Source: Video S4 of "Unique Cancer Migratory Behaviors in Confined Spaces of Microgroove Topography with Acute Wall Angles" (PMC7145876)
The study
The authors cast PDMS substrates with microgrooves 100 µm wide and 40 µm high, with side walls at angles from 60° to 120°, coat them with fibronectin, and film how human mammary epithelial lines move along the walls: MCF10A (normal), MCF7 (non-invasive cancer) and MDAMB231 (invasive cancer). They measure speed and persistence length (distance travelled before a change of direction of more than 90°).

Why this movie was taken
It is the example of an invasive cancer cell (MDAMB231) along an obtuse-angle wall (over 90°; the exact angle is not given), one of a set covering cell types and wall angles. No drug treatment is mentioned. Single panel, grey-scale transmitted light, no fluorescent marker. Cells were seeded 24 h before imaging, at 10× magnification and 37 °C, one image every 5 min. The printed clock (h:min) runs from 0:00 to 6:45; playback is 30 fps. Scale bar 100 µm. Cells chosen for measurement were isolated ones extended along the groove.

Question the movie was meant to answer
How does an invasive cancer cell move along an obtuse-angle wall, in speed, direction and shape?

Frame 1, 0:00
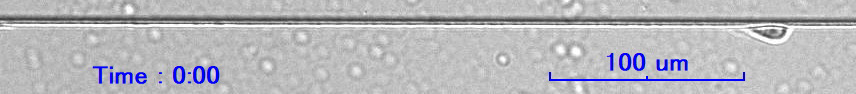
A MDAMB231 cell, an invasive breast cancer line, sits against the side wall of a fibronectin-coated groove, with no other cell in contact; a faint taper at the far edge of the field may be the tip of another. It appears to lie in the corner where floor and wall meet, although transmitted light cannot show how its adhesions divide between the two faces.

In crawling cells generally, actin polymerisation pushes the front out, integrins grip fibronectin, and myosin contraction draws the rear forward as old adhesions release. MDAMB231 cells are mesenchymal-like, with weak cell-cell adhesion, and often migrate alone. A wall can bias protrusion along one axis, leaving the cell to choose between two directions. An obtuse corner is more open than a right-angled one, so it should bend the cell and its actin bundles less. The test is how fast this cell travels, how long it keeps one direction, and how its shape changes.

At 0:00 the cell is compact but already asymmetric, about 20–25 µm long, with a flat side along the wall, a blunt end and a thin taper pointing down the long stretch of wall between it and the far edge. The taper could be an early leading protrusion or a retracting tail; one frame cannot establish direction.

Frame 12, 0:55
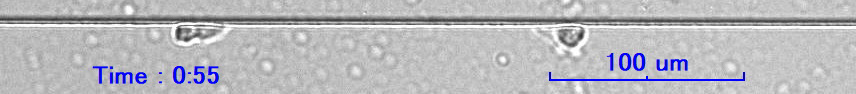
The first cell is crawling fast and persistently, and its direction settles the earlier question: the taper was its leading protrusion. It covers about 100 µm in 55 minutes, near 1.9 µm/min, without pausing or reversing. A thin sheet runs ahead of the thick body along the corner and partly over the floor, while the rear stays smooth and rounded. This fits actin-driven extension with prompt rear release, so the body stays short and compact.

A second cell has entered from the opposite end, so the first is not alone on this wall. It travels toward the first at about 2 µm/min, also taper first, but alternates between a slender form pressed to the wall and a thicker, shorter one, probably cycles of stretching and rear contraction. Because the two move in opposite directions, flow or a shared gradient is an unlikely driver; the wall seems to set the axis and each cell's own polarity the direction. They are now about 190 µm apart.

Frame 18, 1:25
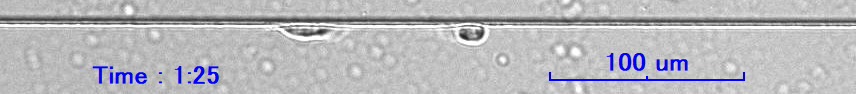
Both cells keep crawling toward each other along the corner, but in the last five minutes the second one stalls while the first does not. The second cell advances at about 2 µm/min until 1:20, slowing steadily, then its body barely moves. Its rear, blunt until now, stays put and is drawn into a taper while a faint sheet still reaches forward, so the cell becomes longer, thinner and pointed at both ends. Either its rear adhesions are releasing late while the front keeps pulling, as in its earlier stretching cycles, or its polarity is weakening before a turn; the two look alike at first.

The first cell loses its ragged floor-side protrusions within ten minutes and becomes a smooth half-disc, flat against the wall. It holds this form for the rest of the interval, without the second cell's stretching cycles, yet covers about 50 µm (1.7 µm/min) behind a faint leading sheet. Fast travel here therefore does not require an elongated body.

About 60 µm still separates the bodies, and roughly 50 µm their faint leading sheets, so contact is an unlikely cause of the stall.

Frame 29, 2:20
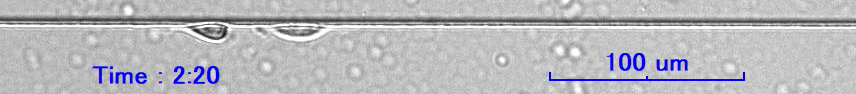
The second cell reverses, so its stall was the start of repolarisation rather than only a late rear release. By 1:35 it is stretched thin, pointed at both ends, with its body only slightly further along. The former rear then pushes out along the wall as the new front. The old front retracts about 40 µm between 1:45 and 2:00, and the cell shortens into a compact body. Probably Rac-driven actin assembly moved to the old rear while myosin contraction emptied the old front. The body retreats at up to about 3 µm/min as the old front pulls in, then unevenly at about 2 µm/min or less, slowing to under 1 at the end as it tapers again.

The first cell follows about 90 µm, slowing late and stretching into a two-pointed form much like the second cell's before its turn.

Their bodies never visibly meet. Contact inhibition through thin protrusions, which come within about 15–20 µm of each other around 1:35–1:45, could have reinforced the reversal, but the stall began earlier. Spontaneous repolarisation is plausible: single MDAMB231 cells on fibronectin lanes reverse without a neighbour, and a lasting protrusion at the rear makes reversal more likely (PMC11062138).

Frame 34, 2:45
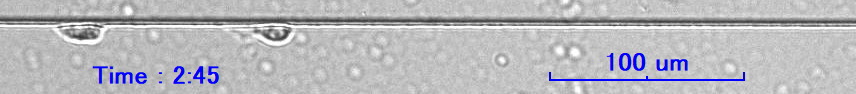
The second cell keeps its reversed direction, with a clear front and rear again. It jumps about 23 µm in the first five minutes, then settles to about 1.6–2.5 µm/min, covering roughly 65 µm by 2:45. Its body stays 20–25 µm long, with a mostly tapered front and blunt rear, so rear contraction keeps pace with protrusion. The initial burst probably reflects release of a last adhesion or stored tension.

The first cell stalls until about 2:40, stretching to around 40 µm with both ends drawn out along the wall, then resumes its original direction. Its trailing end retracts about 18 µm in five minutes, leaving a compact body behind a faint leading sheet. Probably its front kept pulling until myosin contraction freed the rear. The two-pointed form therefore does not commit a cell to turning.

The gap between the bodies widens from about 23 to 77 µm. One cell sprinting away while the other stalls is compatible with contact inhibition, but no contact is resolved.

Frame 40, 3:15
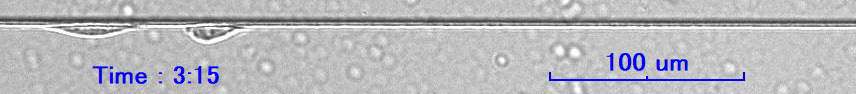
The first cell now repolarises and starts to turn back, ending its long run in one direction, while the second cell's retreat stalls. The first cell jumps about 18 µm by 2:50, then slows to about 1.5 µm/min behind a briefly ragged front divided between wall and floor. From 3:05 its body stops and both ends become pointed. By 3:15 the old front has pulled back into a blunt end, the old rear tapers forward along the wall, and the body has moved back about 6 µm.

The second cell stretches from about 25 to 45 µm, its body nearly stationary. Its leading end retracts about 10 µm after 3:00, while its other end extends toward the first cell with a fine process. Probably two fronts compete for Rac activity.

The first cell's turn begins with the bodies only about 25 µm apart, and at 3:10 the second cell's fine process reaches to within about 11 µm of the first cell's thin front. This is the closest approach so far and keeps contact inhibition through thin protrusions plausible, though no contact is resolved.

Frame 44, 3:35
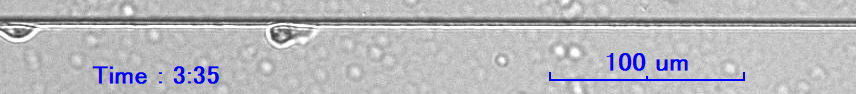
The two cells now separate, each polarised away from the other. Between 3:15 and 3:20 their facing ends retract together, the second cell's by about 13 µm and the first's by about 15 µm, so the gap doubles from 26 to over 50 µm; it reaches nearly 120 µm by 3:35. The second cell's competing fronts have resolved in favour of its retreat: its body starts slowly, then moves at about 3 µm/min from 3:20 to 3:30, rounding as its rear follows, and slows at the edge of the field, where its front is hidden.

The first cell completes its turn and travels about 38 µm (1.9 µm/min) in uneven steps, pausing around 3:25. Its old front is now a smooth, blunt rear, probably myosin-contracted, while by 3:35 the new front spreads a thin sheet along the wall and onto the floor.

Paired withdrawal followed by dispersal resembles contact inhibition of locomotion known from other cells, in which colliding cells on narrow tracks often reverse and part (PMC5161303). Contact is still unresolved here, and coincident spontaneous turns cannot be excluded.

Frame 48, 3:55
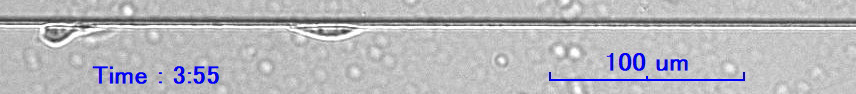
The second cell repolarises again and heads back toward the first, while the first stalls. From 3:40 to 3:50 the second cell flattens against the wall and draws its old rear into a taper along the corner, its other end hidden beyond the field. By 3:55 that end has pulled in at least 20 µm and the body has jumped about 20 µm, compact and rounded behind a long, thin new front. Probably the new front built tension until myosin contraction and adhesion release freed the old one.

The first cell slows from about 2 µm/min to almost nothing. Its blunt rear stops by 3:45, becomes pointed and then creeps backward a few micrometres, stretching the cell to about 37 µm. It may be turning, but this form has also preceded resumed travel.

The turn and the stall both begin with over 100 µm between the cells, so contact between them is not required. Spontaneous repolarisation gains support, although the second cell could have met an unseen neighbour outside the field.

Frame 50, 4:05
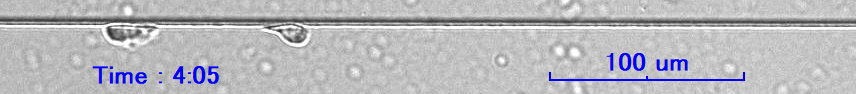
The first cell completes its turn and now heads toward the second, so both cells again approach each other along the corner. Its new front extends first, about 10 µm by 4:00, while the old front yields only slightly. The old front then retracts about 22 µm in five minutes, leaving a compact, rounded body behind a thin taper. As at 3:15, and unlike at 2:40, its two-pointed stall led to a reversal. Probably adhesions at the old front resisted until myosin contraction freed them.

The second cell does much the same one step earlier: its rear surges about 23 µm by 4:00, shortening the long taper, then both ends advance at about 2 µm/min. By 4:05 its floor-facing edge becomes ragged, perhaps from small ruffles or blebs.

The first cell turns toward its neighbour with roughly 70–90 µm between visible edges, which contact inhibition would not predict. Spontaneous repolarisation fits better; attraction is possible, but one paired turn cannot show it.

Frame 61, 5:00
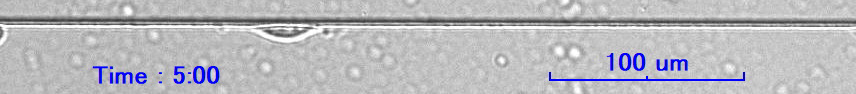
The second cell reverses again, this time by swinging partly off the wall. By 4:15 a broad, thin sheet spreads from its rear over the floor, away from its neighbour, while its body is still about 15 µm further forward. By 4:30 the old front is gone and the body stands across the corner behind this fan. Probably a wide Rac-driven lamellipodium outcompeted the narrow wall-side front. By 4:40 the new front tapers along the wall, but the rear stays out on the floor, with the body slanted, until 4:45; by 4:50 it has pulled in and the cell is compact at the wall. It leaves the field almost completely by 5:00 at about 2 µm/min. The wall therefore guides this cell without confining it.

The first cell stretches more than it travels: its front extends about 15 µm by 4:40 while its rear advances by only about 10 µm. Between 4:40 and 4:45 the front collapses back about 19 µm and the cell recoils into a compact body where it was at 4:10, probably because new front adhesions failed under tension. By 5:00 it is two-pointed, about 35 µm long and nearly stationary, so its next direction is open.

Contact through unseen protrusions could explain the second cell's turn (visible gap about 30 µm at 4:15–4:20), but hardly the first's recoil, at over 60 µm.

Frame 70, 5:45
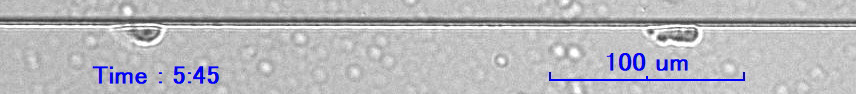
The first cell resolves its two-pointed stall by moving off again toward the end where the second cell left the field, so its recoil did not become a lasting turn. Its front creeps forward until 5:10 with the body almost still. Its rear then pulls slightly off the wall and retracts about 27 µm between 5:15 and 5:20, rounding the body behind a thin leading sheet, probably as myosin contraction breaks the last rear adhesions. It then averages about 1.7 µm/min in uneven steps, compact and tapered, slowing to about 1 in the last five minutes.

A third cell enters from the opposite end and travels the same way, averaging about 2.6 µm/min in uneven steps. It shortens to a half-disc by 5:40, then surges about 20 µm and lengthens, with a lobed front that could be blebs or ruffles.

The first cell set off with no visible neighbour within about 100 µm, so it settled its direction without contact, which supports spontaneous repolarisation. The shared direction may be coincidence, given the earlier opposed paths.

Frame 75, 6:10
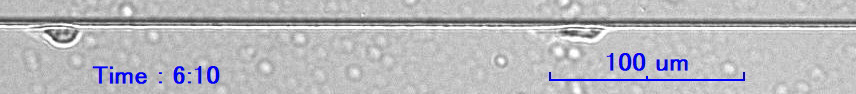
The first and third cells keep crawling the same way along the corner, and the first overcomes a brief competing protrusion without turning. It moves at about 2 µm/min until 5:55, when a thin sheet spreads from its rear over the floor. By 6:00 its rear corner is drawn out there, about 13 µm from the wall, making the cell triangular, and its body has advanced only about 2 µm. By 6:05 this corner has pulled in, and the cell lies along the wall again, back at about 2 µm/min behind a thin taper. The second cell's similar fan preceded a reversal; here the wall-side front probably kept the stronger Rac activity while myosin contraction recovered the floor-side lobe.

The third cell loses its lobed front by 5:50, so that was transient. It accelerates to about 3 µm/min by 6:00, compact and rounded at the rear, then slows to about 0.5 as it flattens, becomes pointed at both ends and extends a faint sheet forward. This stall could lead to resumed travel or a turn.

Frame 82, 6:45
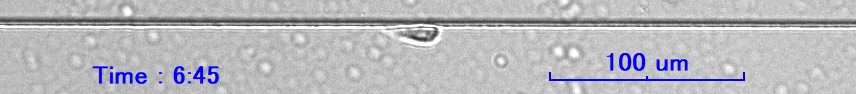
The third cell resolves its stall by resuming travel, not turning, and the wall keeps guiding it to the end. Its rear pulls in about 18 µm by 6:15, then it averages about 2.3 µm/min over the interval. At 6:20 its body is a wedge with a broad rear tilted off the wall. At 6:35 it slows to about 1 µm/min, the rear held and drawn to a point; by 6:40 it has shortened into a half-disc and moves again at about 2.6 µm/min, ending with a tapered front and blunt rear. Probably front traction stretches the cell until myosin contraction releases rear adhesions.

The first cell stalls around 6:20 and 6:35, its rear tapering the second time, then leaves the field the same way.

Overall, these cells move at about 1.5–3 µm/min between stalls, mostly compact. The wall fixes the axis, but direction is changeable: the first two cells reversed repeatedly, while the third never did in view. With no other wall angle here, the obtuse geometry's own contribution cannot be judged.

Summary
MDAMB231 cells crawl along the corner, probably by actin protrusion in front and myosin-driven release behind.

The first cell kept one direction for about 3 h (roughly 290 µm), despite a stall before 2:40. A second cell entering from the opposite end approached it, stalled near 1:25 and reversed by 1:45, with the first following. The first turned at 3:05–3:15, and the two separated by 3:35. The second turned again around 3:55 and at 4:15–4:30, then had almost left by 5:00. The first turned back around 4:00–4:05, recoiled briefly at 4:40–4:45, set off again at 5:15–5:20 and left by 6:45. A third cell followed without reversing.

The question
Partly answered.
- Speed: These cells travel at about 1.5–3 µm/min between stalls. The first averaged about 1.7 µm/min to 2:20, the third about 2.3–2.6 µm/min.
- Direction: The wall fixes the axis, but cells reverse. The first had runs of about 290, 65 and 35 µm, a recoil of about 15 µm, then at least 140 µm before leaving; the second reversed three times in view (turns by 1:45, 3:55 and 4:30).
- Shape: Moving cells are mostly compact, 20–25 µm, with a tapered front and blunt rear (0:00, 6:45). Stalled cells stretch to 35–45 µm (3:15, 5:00).

In the paper's companion movies, MDAMB231 cells tracked along a vertical wall averaged about 1.0–1.3 µm/min and along an acute wall about 1.7 µm/min, without reversing while tracked, and MCF10A cells along an obtuse wall about 0.4–0.9 µm/min. With a few cells per movie and several truncated by the field edge, these differences only suggest that the invasive cells are faster; effects of obtuse geometry cannot be judged.

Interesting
1. Withdrawal between neighbours. Facing ends retracted together at 3:15–3:20, after thin protrusions came within about 11 µm at 3:10, and the first cell's long run ended there. This could be contact inhibition of locomotion. Low confidence: contact is unresolved, other turns occurred far from any visible neighbour, and single MDAMB231 cells on fibronectin lanes also reverse spontaneously (PMC11062138). Test with high-resolution membrane imaging, comparing turning rates with distance and in solitary cells.

2. A two-pointed stall with two outcomes. Stretched cells either resumed travel (2:40, 6:15) or reversed (1:45, 4:05), often ending when one end retracted abruptly; at 4:45 it was the front that let go, and the first cell recoiled. Competing fronts may be settled by myosin contraction and adhesion release. On flat lanes, a lasting rear protrusion makes reversal more likely (PMC11062138). The shape is clear, the mechanism a guess. Test with Rac and myosin reporters, local Rac photoactivation and myosin inhibition.

3. Floor-side fans. A sheet spread off the wall before one reversal (4:15), but a similar one was recovered without turning (5:55–6:05). The wall may bias protrusion without confining it. Moderate confidence; test with fan frequency across wall angles and three-dimensional adhesion imaging.

